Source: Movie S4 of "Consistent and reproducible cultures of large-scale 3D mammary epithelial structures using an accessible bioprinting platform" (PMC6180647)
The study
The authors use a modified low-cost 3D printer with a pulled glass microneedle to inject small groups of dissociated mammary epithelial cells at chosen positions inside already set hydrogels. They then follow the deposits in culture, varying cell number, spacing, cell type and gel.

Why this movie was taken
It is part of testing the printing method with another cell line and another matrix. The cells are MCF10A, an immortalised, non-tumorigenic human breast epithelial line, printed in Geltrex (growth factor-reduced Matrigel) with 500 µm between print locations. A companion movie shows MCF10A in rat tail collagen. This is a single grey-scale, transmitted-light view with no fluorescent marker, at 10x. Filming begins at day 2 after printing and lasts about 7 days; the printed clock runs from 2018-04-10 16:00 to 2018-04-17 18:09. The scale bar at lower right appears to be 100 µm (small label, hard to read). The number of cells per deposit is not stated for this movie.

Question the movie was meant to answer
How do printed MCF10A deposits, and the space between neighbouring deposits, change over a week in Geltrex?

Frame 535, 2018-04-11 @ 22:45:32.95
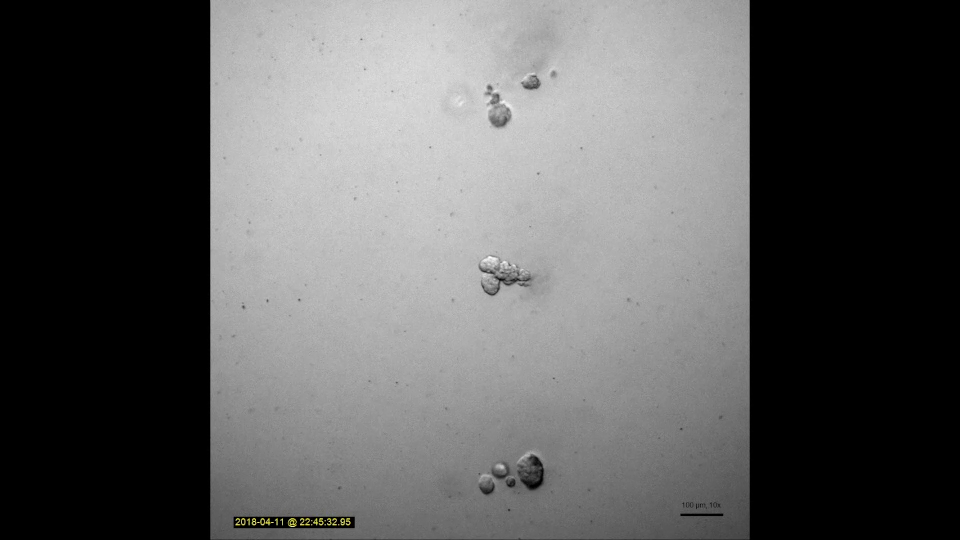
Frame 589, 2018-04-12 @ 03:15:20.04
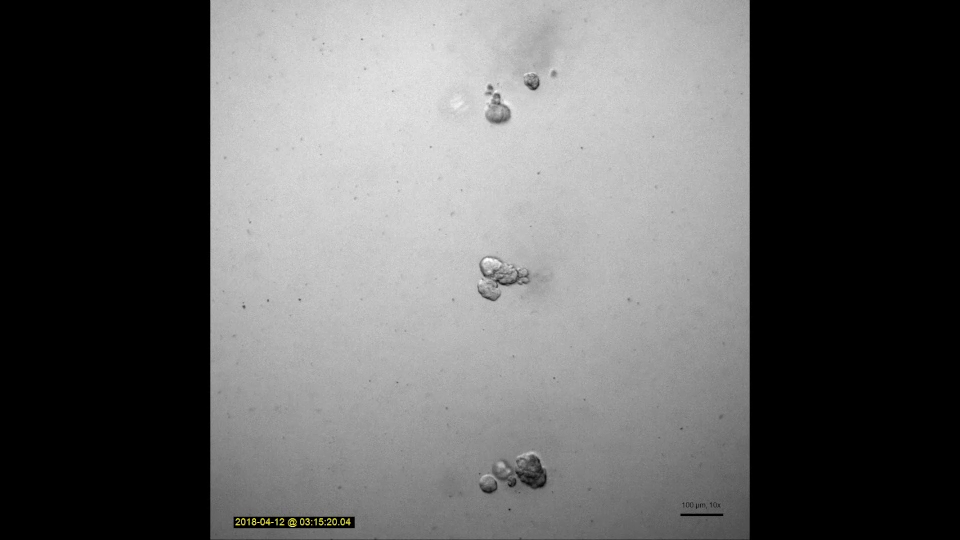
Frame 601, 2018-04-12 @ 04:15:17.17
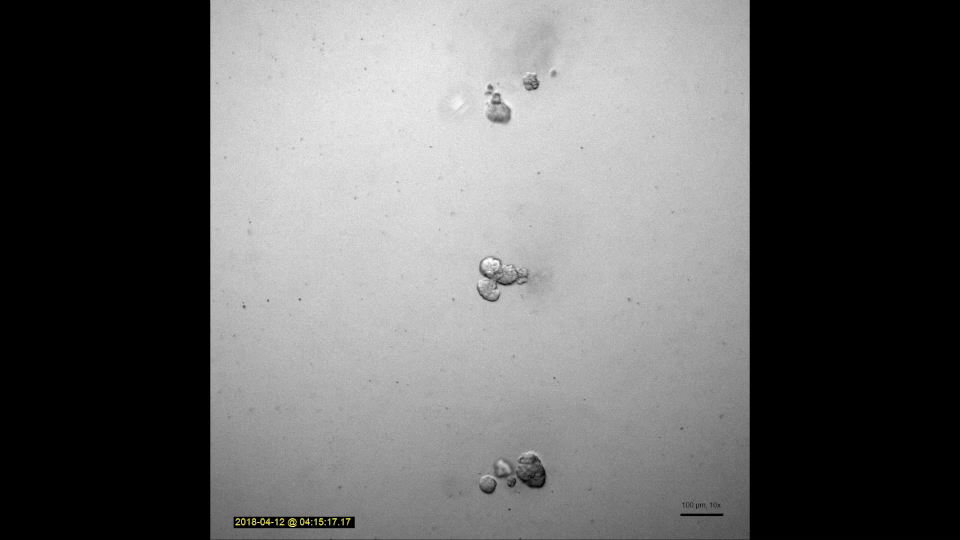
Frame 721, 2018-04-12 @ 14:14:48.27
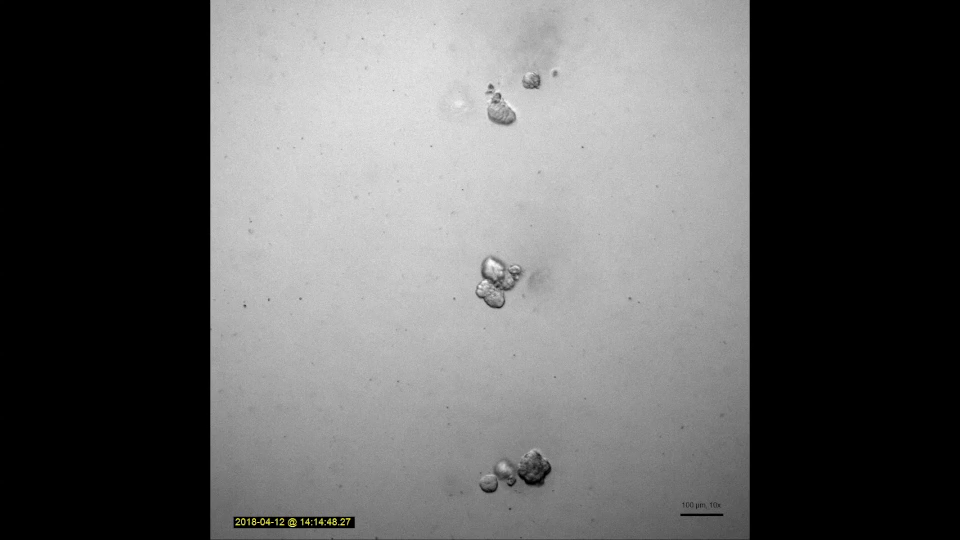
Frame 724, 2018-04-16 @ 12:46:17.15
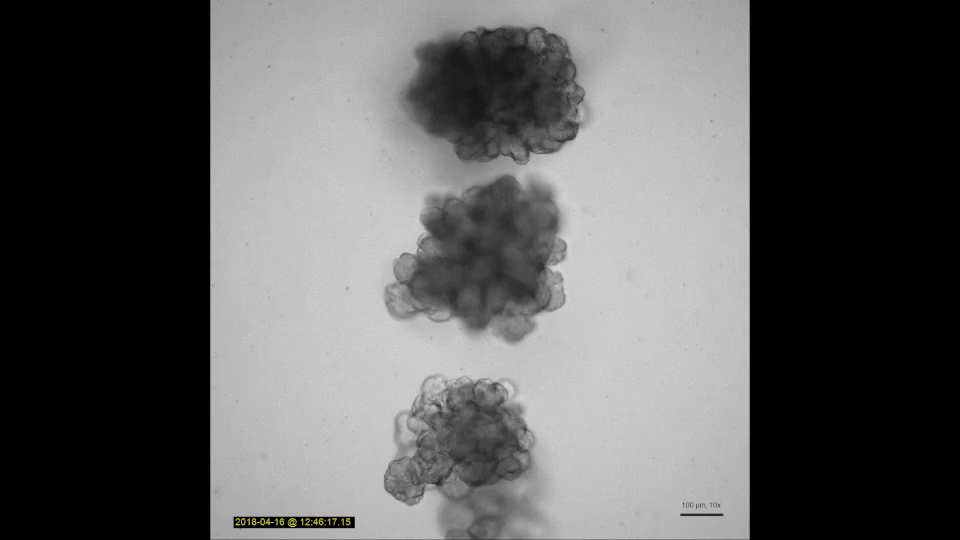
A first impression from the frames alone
The deposit that looks smallest before the gap becomes the largest mass after it. Seen: at frame 721 the upper deposit is a body roughly 50-70 µm long with a detached group of about 40 µm, the middle aggregate is the largest (about 120 µm), and the lower deposit is a cluster with small satellites. At frame 724 the order has changed: the upper mass is the largest and darkest (about 400 x 320 µm) and the lower the smallest. Inference: if these are the same deposits, with solid rounded volumes, the upper one needs roughly seven doublings in about 94 h, near 13 h each. That is faster than the roughly day-long cycle usual for MCF10A and faster than the filmed pace. In-focus size at day 4 therefore does not predict mass size. Either many cells lay out of focus (the largest haze lies beside this deposit), nearby groups fused, the mass is partly hollow, or another set of deposits was filmed.

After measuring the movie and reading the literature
Size swap spans a hidden sample change
The clump that looks smallest before a four-day gap seems to be the biggest after it, but the microscope filmed another gel during part of that gap and nothing in the background matches across it, so the two views cannot be shown to be the same clumps.

The decisive test, showing that the same three deposits were filmed before and after the gap, failed; the records needed to settle it (stage position, z-stacks) are not available.

The order does change. At frame 718 the upper deposit has 1707 px in focus, the middle 2132 and the lower 2273. At 724 the areas are about 24200, 22200 and 16300 px, the upper outline including blur. So the lower cluster, not the middle, was slightly largest before. Nor was the upper deposit clearly small: counting haze, the three columns are about equally dark (667, 666, 702), by a rough proxy.

Read as growth of the same deposits, this needs doublings every 15, 19 and 22 h. Seven filmed stretches give 25-66 h. The excess affects all three deposits, not just the upper one.

The clocks give a simpler account. The companion collagen movie, S3, begins 21 minutes after S4 stops. S3 later pauses, S4's second part lies within that pause, and S3 returns 17 minutes after S4's last frame. The two movies share a fixed background pattern at zero shift that is not a compression grid. I infer that one microscope was passed between samples. S3 filming fills only about 43 of the 94.5 h, so the rest of the gap is unexplained.

Did the second visit return to the same place? Specks in the gel match strongly in 3 of 3 masked control pairs, with a 4° rotation, and over 29 h after the gap. Across the gap they do not match at any shift or rotation tried. The test would miss the same place if blur reached about 10 px or some 90% of specks were lost. S3's own long gaps provide no usable remount control. Haze close below the lower mass at 724 favours another stretch; the unchanged row direction, count and rough spacing favour the same one.

The paper presents the movie as one follow-up and, in the passages read, mentions neither gap nor swap. Its Fig 6b shows unequal, lobed day-7 masses about 290-380 µm across, so the post-gap masses are the ordinary result. Papers opened contain no matching rank-reversal claim in the passages read.

Conclusion: an apparent reversal across one splice in three deposits whose identity is not established, best treated as an artefact of joining two visits. Out-of-focus cells are the leading alternative. Growth or spacing should not be measured across frames 721-724.

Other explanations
1. Same deposits, many cells out of focus before the gap (about 30%). For: largest haze at the upper deposit; whole-column optical density about equal in 3 of 3. Against: haze occurs at all three; at 718 the upper haze is upper right, while the blurred part of the 724 mass is on its left; no speck match. A large focal change would remove that last objection.

2. Same deposits, true fast growth with rank reversal (about 8%). For: Fig 6b masses at day 7 are of comparable size, so large growth by then is usual. Against: needs 15-22 h doublings, faster than all 7 filmed stretches measured (25-66 h). Projected area understates volume if cells are out of focus, so this is not decisive.

3. Fusion or hollow masses inflating volume (about 5% as sole cause). For: many-lobed masses, neighbouring small bodies at 721. Against: Fig 6e, one section, shows largely cellular lobules with small cavities; fusion of the few visible bodies cannot add a 50-fold volume.

4. Changed magnification: unlikely. Spacing is similar and the fixed pattern stays at zero shift; neither strictly measures objective power.

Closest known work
Nearest: PMC6180647 (source, opened in passages): same cells, gel and spacing; Fig 6b shows similar day-7 masses. It does not discuss deposit ranking or the gap.

PMC8748891 (opened in passages): MCF10A organoids, one per well, projected area by autofocused bright field, so identity is kept; not printed. PMC3495770 (opened in passages): stresses how hard it is to measure the same mammary organoids over time and uses optical coherence tomography; co-culture, no rank reversal in the passages seen. PMC6522494 (opened in passages): same printer, MCF12A with tumour lines; no early-versus-late size comparison in the passages seen. PMC3972096: not opened, search listing only.

Left as new: only the note that this movie joins two visits; no new biology.

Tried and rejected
Speck registration at ±15°, 90/180/270° and round the full circle in 3° steps: no match across the gap. Limits of that negative: blur of 10 px or more defeats it, and with only 5-10% of specks kept it is marginal. A first pass gave only the zero-shift optical peak at 721→724. Checked whether the pattern shared with S3 was compression: no codec-step peaks, absent in S2, weak in S1. A global threshold merged the upper two masses; replaced by a seeded split. Optical density as a focus-tolerant size is weak because cells refract more than they absorb and the upper haze is cut off. S3's gaps gave no usable remount control. Searches found no printed MCF10A doubling time that I used; the comparison rests on filmed pace.

